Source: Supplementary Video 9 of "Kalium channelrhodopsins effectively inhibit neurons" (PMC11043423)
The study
The authors test light-gated potassium channels (kalium channelrhodopsins, KCRs) in flies, C. elegans and zebrafish, and compare them with the light-gated chloride channel ACR1.

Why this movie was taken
It is one of three example worm-tracking videos, one per opsin line. A single C. elegans roams a 5 × 5 mm arena cut in acrylic on an agar plate, filmed in infrared at 30 frames per second. The supplement lists the worm as snt1>KCR1-GS (opsin in all neurons), grown with 2 mM all-trans-retinal, the cofactor the opsin needs; the main text cites this video set alongside KCR2-ET, so the exact opsin is not fully certain. The coloured dots are DeepLabCut key points, ten placed along the body; they are tracking marks, not fluorescence, and which colour is the head is not stated. Stated protocol: 10 s infrared only, 10 s with added green light (530 nm, 75 µW/mm²), then 40 s infrared only. No clock or scale bar is visible in the frames supplied; playback speed is not confirmed.

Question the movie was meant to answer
Does the worm's movement or posture differ between the periods before, during and after illumination, and if so how?

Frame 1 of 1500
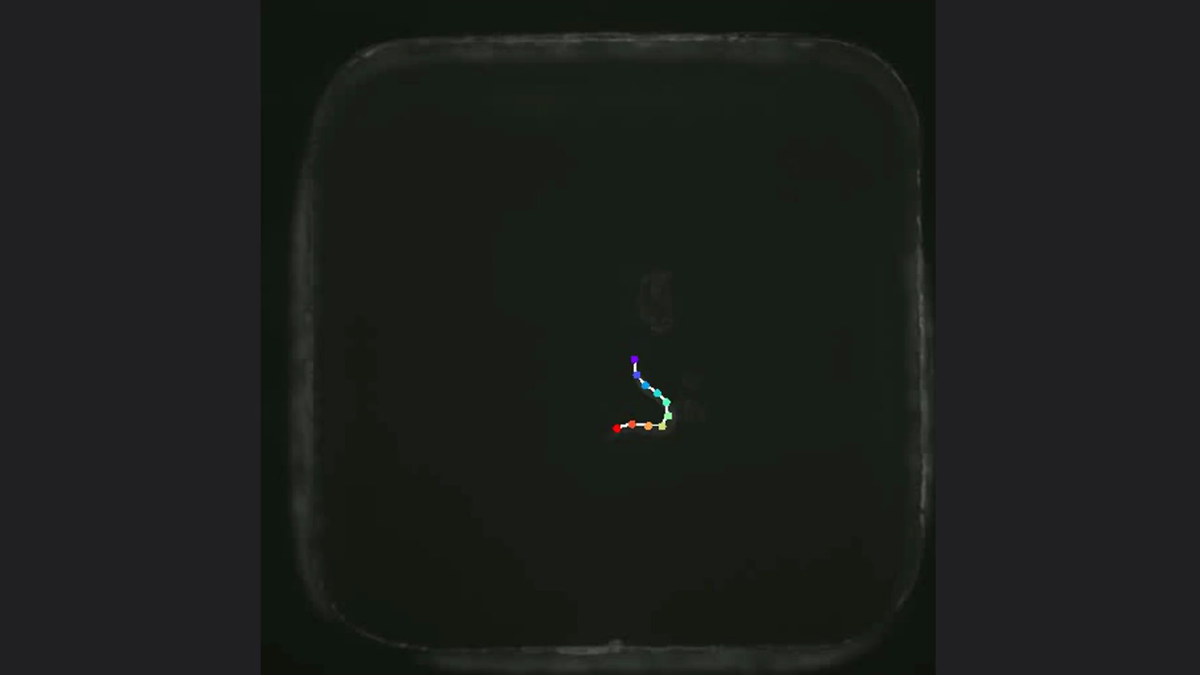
The system is one freely moving C. elegans, whose nervous system bends the body against agar to crawl. In worms generally, interneurons select forward or backward movement, cholinergic motor neurons contract muscle on one side, and GABA motor neurons relax the opposite side. Proprioceptive feedback helps pass each bend along the body, producing the travelling wave that gives thrust.

Here the opsin, listed as KCR1-GS, is expressed in all neurons, with all-trans-retinal supplied because the channel needs it to sense light. Green light should open it, letting potassium leave and holding neurons near the potassium reversal potential, too negative to release much transmitter. The test is whether crawling then stops, what posture the muscles adopt once excitatory and inhibitory input both fall, and whether movement returns in the dark.

By the protocol, this first frame belongs to the infrared-only baseline. The ten key points trace a deep bend near mid-body and a shallower opposite curve toward one end, so muscle tone differs along the body, as expected of a crawling posture. Scaled to the arena, the worm is about 1 mm long, consistent with an adult. It lies well away from the walls, so they are not shaping this bend. A single frame cannot show whether it is moving, or which end leads.

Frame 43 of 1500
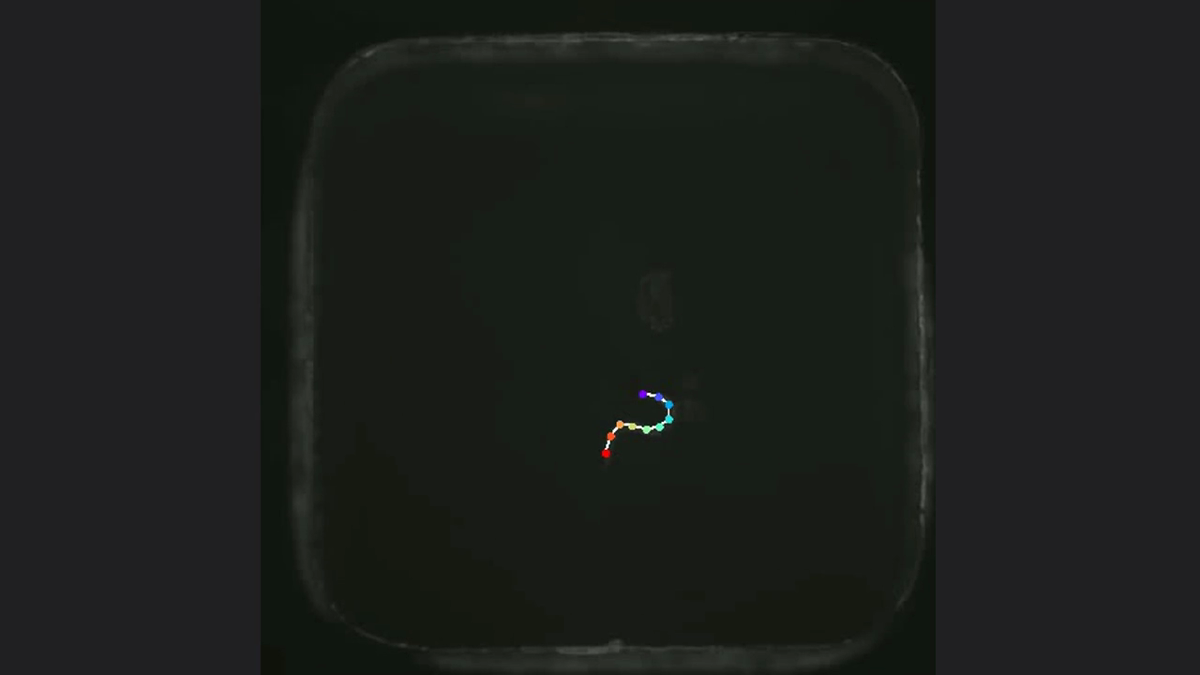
The worm is crawling, with a wave of muscle contraction passing back along the body from the leading end (the red key point). The deep bend stays almost fixed on the agar while the body slides through it, so it shifts from mid-body toward the trailing end. The leading end meanwhile swings into a new, opposite bend that the segments behind begin to follow, and the trailing end is drawn along roughly the same track. Agar normally resists sideways slip, which would let these backward-moving bends push the animal ahead.

Which end is the head is open. In the companion films of the other opsin lines, marked the same way, worms travel mostly violet end first, so if the marks are consistent this red-led travel is backward crawling. The usual preference for forward crawling argues the other way. Advance is about 0.24 mm in 1.7 s, peaking near 0.3 mm/s and falling below 0.1 mm/s in the second half, an ordinary crawling speed. By protocol this is still baseline, so the propagating wave shows that the motor circuit works before green light, despite opsin expression and retinal.

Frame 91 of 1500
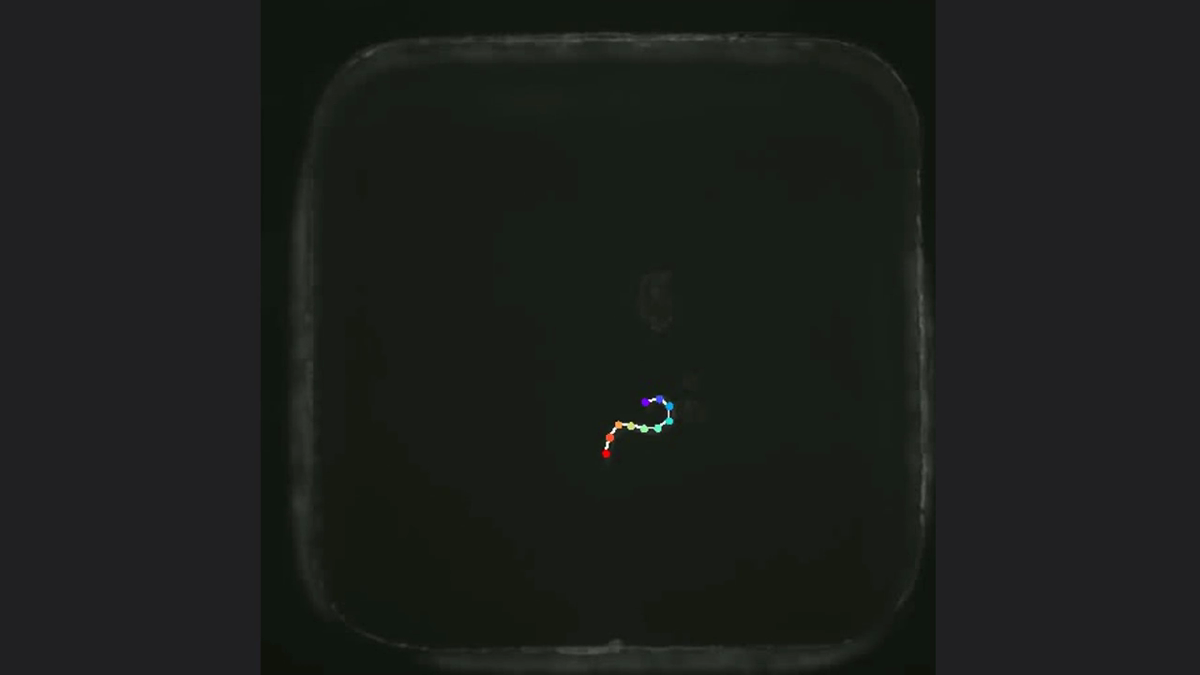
The worm has paused: the wave of bending has stopped travelling, and the posture is held almost unchanged. The red end and the mid-body stay essentially in place, and the deep bend no longer shifts along the body. Only the violet end clearly moves, curling inward by about 0.1 mm, then partly relaxing.

By protocol this is still baseline, so the pause is probably spontaneous, a brief state in which neither the forward nor the backward command circuit dominates. The retained bends suggest that muscle tone persists, though friction with the agar could also help hold them.

A swing at one end of a stationary worm resembles head foraging. In the companion films the violet end is likewise the one that swings when a worm rests, and it usually leads. The violet end is therefore probably the head and the earlier red-led travel probably a reversal, unless the end labels are swapped in this animal. Because this worm can stop without green light, a later stop alone would not show opsin silencing; its timing, duration and posture will matter.

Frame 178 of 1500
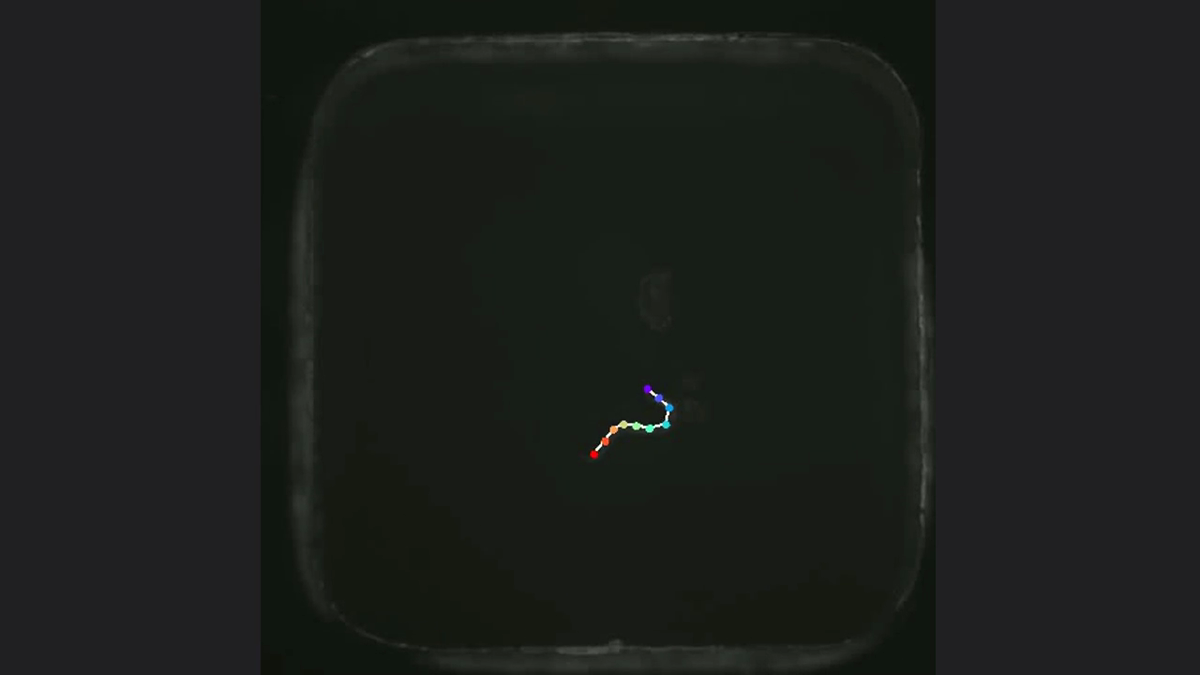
The worm briefly switches its crawling direction and then switches back, gaining almost no ground. First the body slides violet end first: the red end draws in by about 0.15 mm while the violet end curls further around the deep bend. It then slides red end first, so the red end pushes back out and the violet end withdraws from the curl. The red end has stalled by the close, although the violet end is still unbending.

The inward violet curl during the preceding pause led into this slide, with the same end bending further before the body followed. Each phase lasts only a second or two, which would fit spontaneous alternation between the forward (AVB-type) and backward (AVA-type) command circuits. If violet is the head, a short forward move with a deep head bend was followed by a short reversal; the opposite polarity remains possible. By protocol no green light is on, so stalls and direction changes belong to this animal's baseline.

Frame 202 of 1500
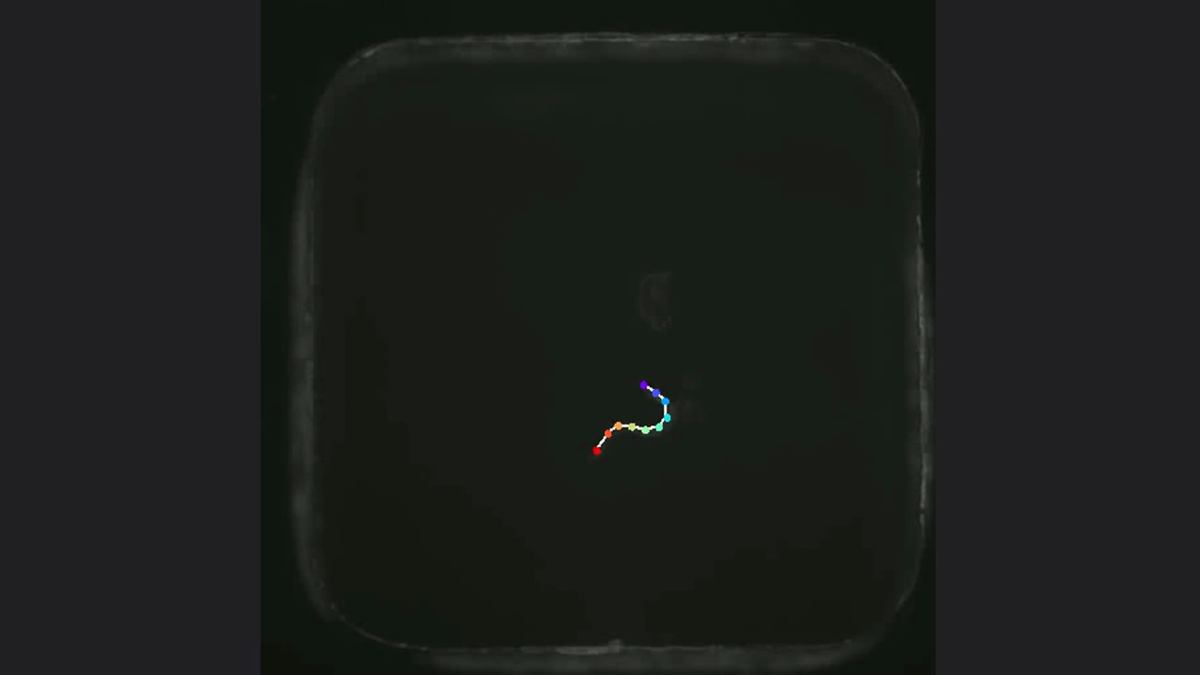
The worm makes one more small slide, violet end first, then stops and holds its posture. Within about ten frames the red end draws in and the mid-body shifts by roughly 0.05 to 0.08 mm along its own track, around the deep bend, which stays nearly fixed on the agar. The slide then ends abruptly, and all ten key points stay almost still for the rest of the interval. The points shift together and do not return, so this is real travel rather than tracking jitter.

The slide ran near normal crawling speed, so the muscles can still generate thrust. What failed to last was probably the directional command, perhaps a bout of forward crawling begun and cut short if the violet end is the head. Holding both bends is again consistent with persistent muscle tone, helped by agar friction. By protocol the green light is still off, so this still posture is a second baseline pause, against which any stop in the light must be judged.

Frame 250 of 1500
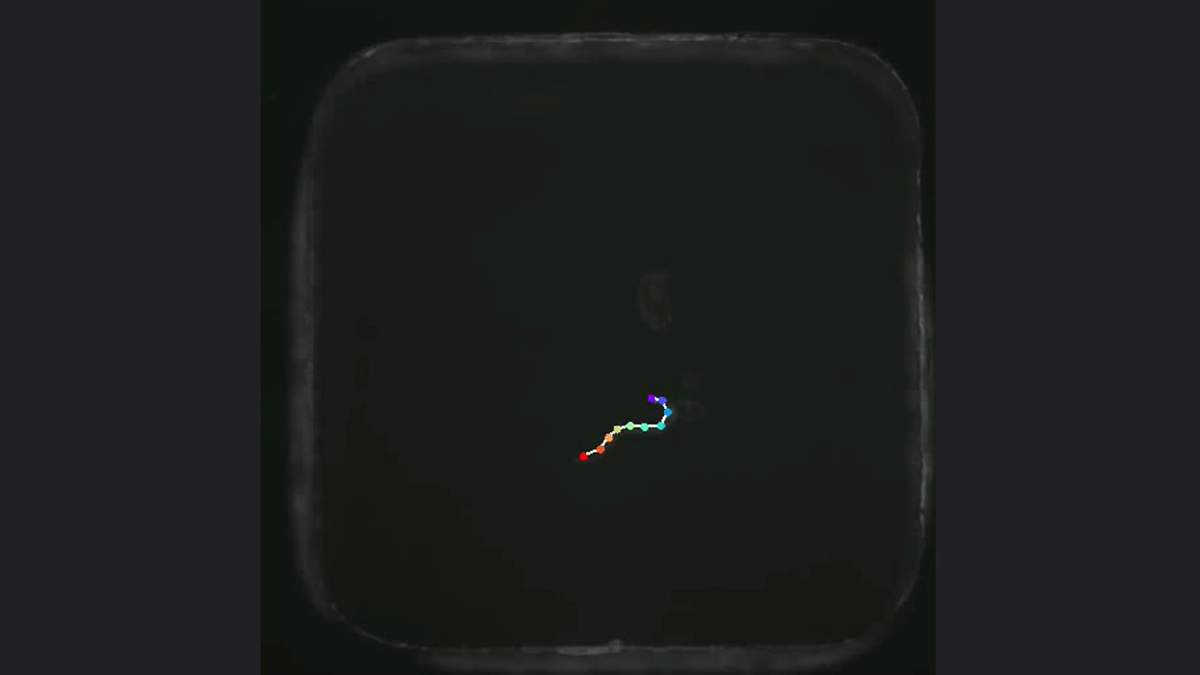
The worm ends its pause and resumes crawling red end first. For about the first 24 frames, its mid-body stays in place and only the violet end curls inward, by some 0.08 to 0.1 mm. The body then slides by roughly 0.12 mm in two steps, and the violet end follows into the deep bend. The shallower bend stays almost fixed on the agar while passing from nearer the red end toward mid-body, and the red tip starts a new bend. This is a contraction wave travelling back from the leading end, so the motor circuit has re-engaged after the stop.

The violet end has now swung on its own in both baseline pauses while the red end stayed still, which favours violet as the foraging head and this slide as a reversal (AVA-type drive). Tail movement is the alternative, so polarity is still not settled.

If these 1500 frames cover the full 60 s protocol, green light begins around frame 250. The worm is therefore probably crawling as it approaches illumination, a useful starting point for judging any arrest.

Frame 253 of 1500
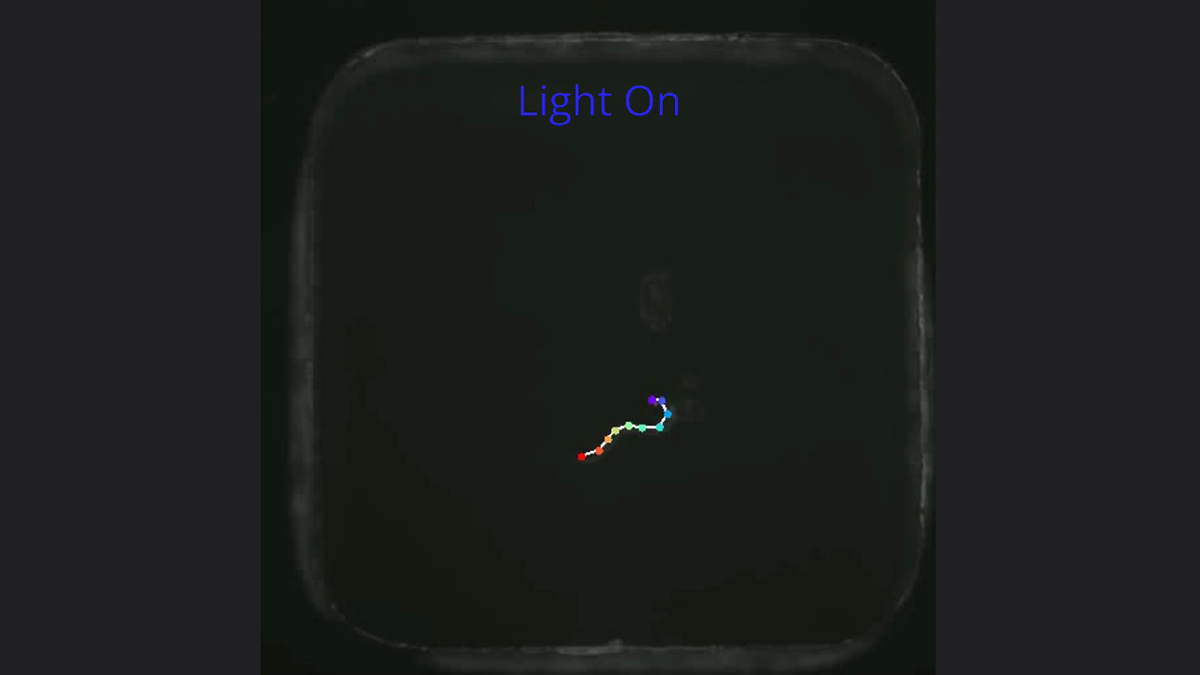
Green light has just come on, and the worm has not visibly responded: it is still finishing the red-led slide it had begun. The "Light On" label appears just after frame 250, which supports the estimate that 1500 frames span the 60 s protocol at real-time speed. Since then, most of the body has advanced by only about 0.01 to 0.02 mm, barely above tracking jitter, but the shift runs consistently along the body and both bends are kept.

That is expected at roughly a tenth of a second. Kalium channelrhodopsins generally open within milliseconds, so potassium is probably already leaving the opsin-bearing neurons and pulling them toward silence. Transmitter already released must still clear, and muscle calcium and tension must decay, before the body changes. The worm therefore enters illumination moving, with two bends intact, so the next frames can test both arrest and loss of muscle tone.

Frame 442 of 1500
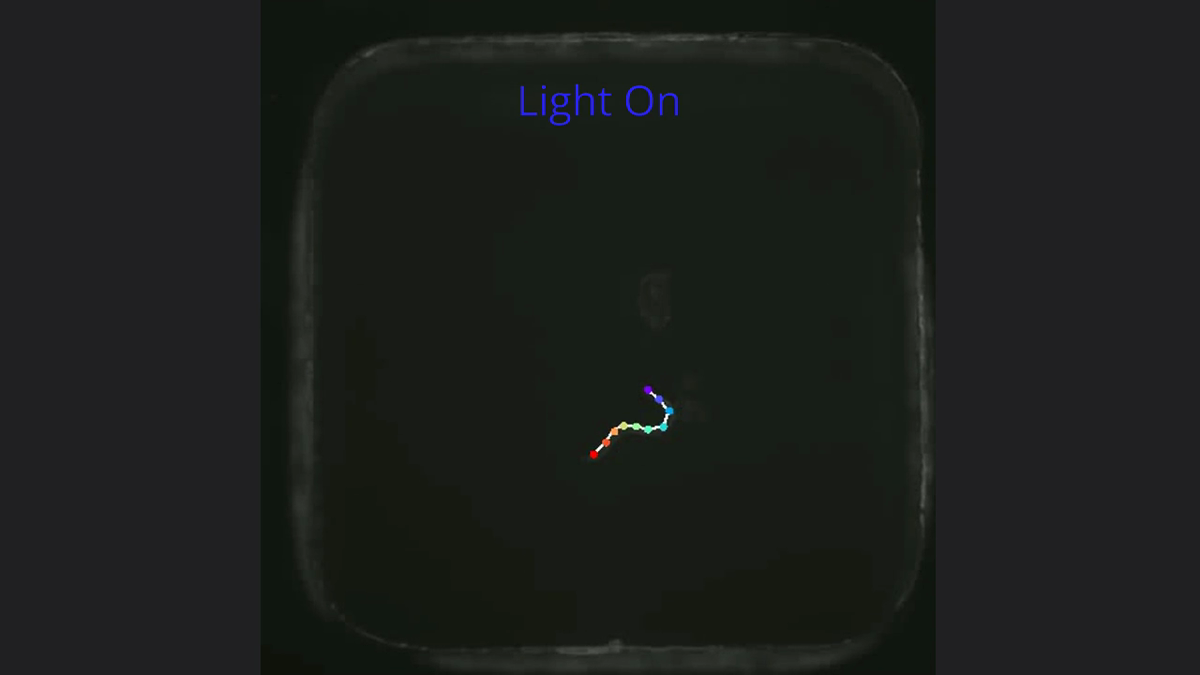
Under green light the worm's crawling stops abruptly, as expected if the opsin holds its neurons too hyperpolarized to drive regular waves. The red-led slide continues at normal speed, near 0.24 mm/s, for about a third of a second after light-on, then halts within a frame or two. From about 0.8 s the body creeps back violet end first along its own track, by roughly 0.1 mm, fast at first and fading over a few seconds until it is almost still.

No new bend forms. The two ends straighten, the violet curl most of all, while the mid-body bends persist. The key-point length rises by only about 2% and returns to its earlier value, no more than baseline scatter, so the worm neither collapses limp and straight nor contracts grossly. The smooth fading suits decaying muscle tension, with friction or residual tone preserving the bends. Companion worms with ACR1 or KCR1-ET also creep slightly violet end first in the light. Weak drive from incompletely silenced neurons remains possible: in other work wild-type KCR1 in worm muscle gave brief elongation, then contraction (PMC12866730).

This slowing outlasts either baseline pause and starts promptly after light-on, favouring a light effect, but one worm without a no-retinal control cannot exclude a spontaneous stop.

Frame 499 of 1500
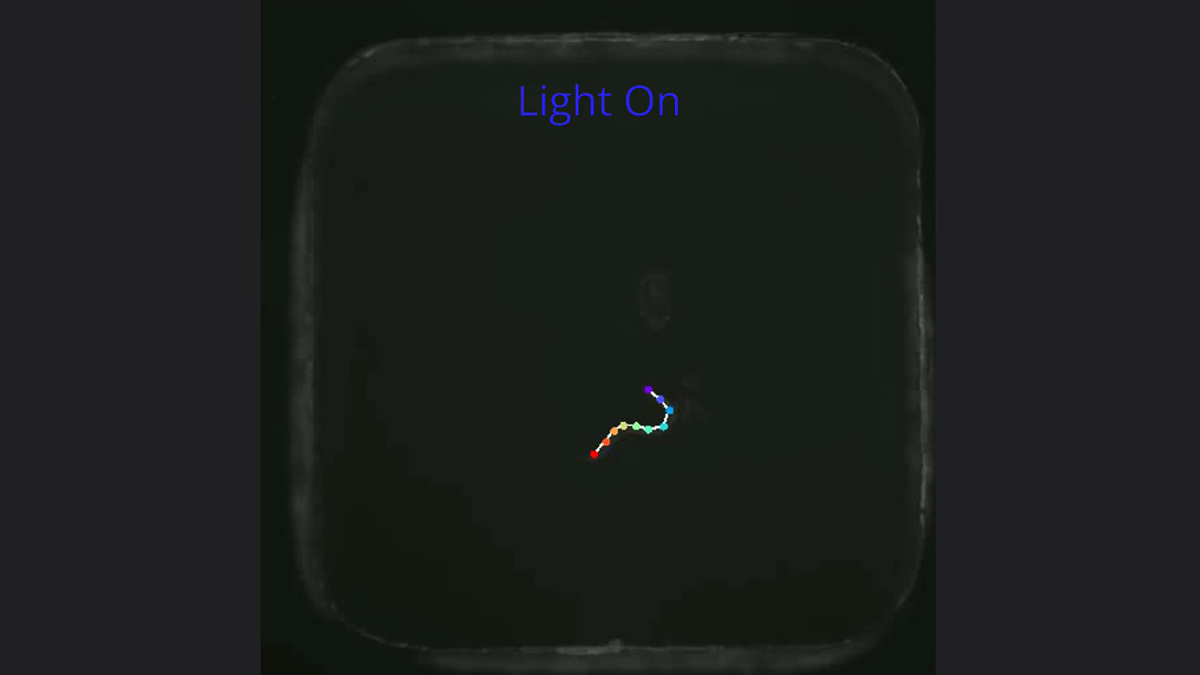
The worm is now fully arrested: over roughly the last two seconds of green light, every key point stays within tracking jitter, and the slow violet-led creep has ended. Neither end swings. In both baseline pauses the violet end swung by about 0.1 mm within a second or so while the body rested, so this arrest looks deeper than a pause. That fits pan-neuronal silencing reaching head as well as body motor circuits, with the opsin probably still passing enough potassium current to prevent escape during the light.

Both mid-body bends are unchanged, and body length stays steady, with no sign of late contraction. With the creep gone, the earlier movement looks more like a relaxation settling to rest than sustained weak drive, though a fading drive would look the same. The held shape could reflect residual muscle tone or a slack body kept in place by agar friction, and posture alone cannot separate these.

Light should end about now, and how soon bending waves return will test whether the arrest is light-dependent and reversible.

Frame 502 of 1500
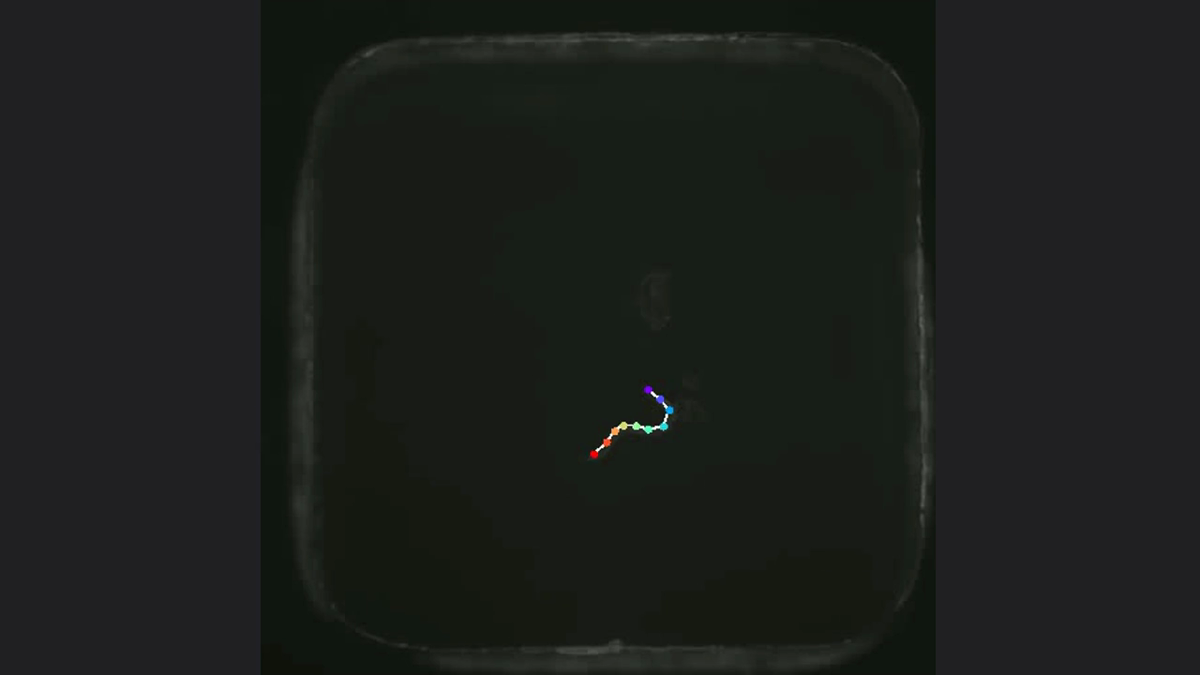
Green light has just ended and the worm is still arrested, holding the same two mid-body bends. The "Light On" label disappears between these frames, 10 s after it came on, but no key point moves beyond tracking jitter and neither end swings.

A tenth of a second of stillness does not mean silencing has outlasted the light. Kalium channelrhodopsins generally close within tens to hundreds of milliseconds of darkness, so the potassium current is probably only starting to fall. Neurons must then depolarize, release transmitter, rebuild muscle tension and re-coordinate a bending wave before the body can move.

The unchanged shape also shows no immediate rebound twitch. The worm therefore enters the dark from complete rest, so any new movement will be easy to detect. Quick recovery would support reversible, light-dependent silencing. A long delay could reflect slow channel closure, slow restart of the network or a spontaneous pause.

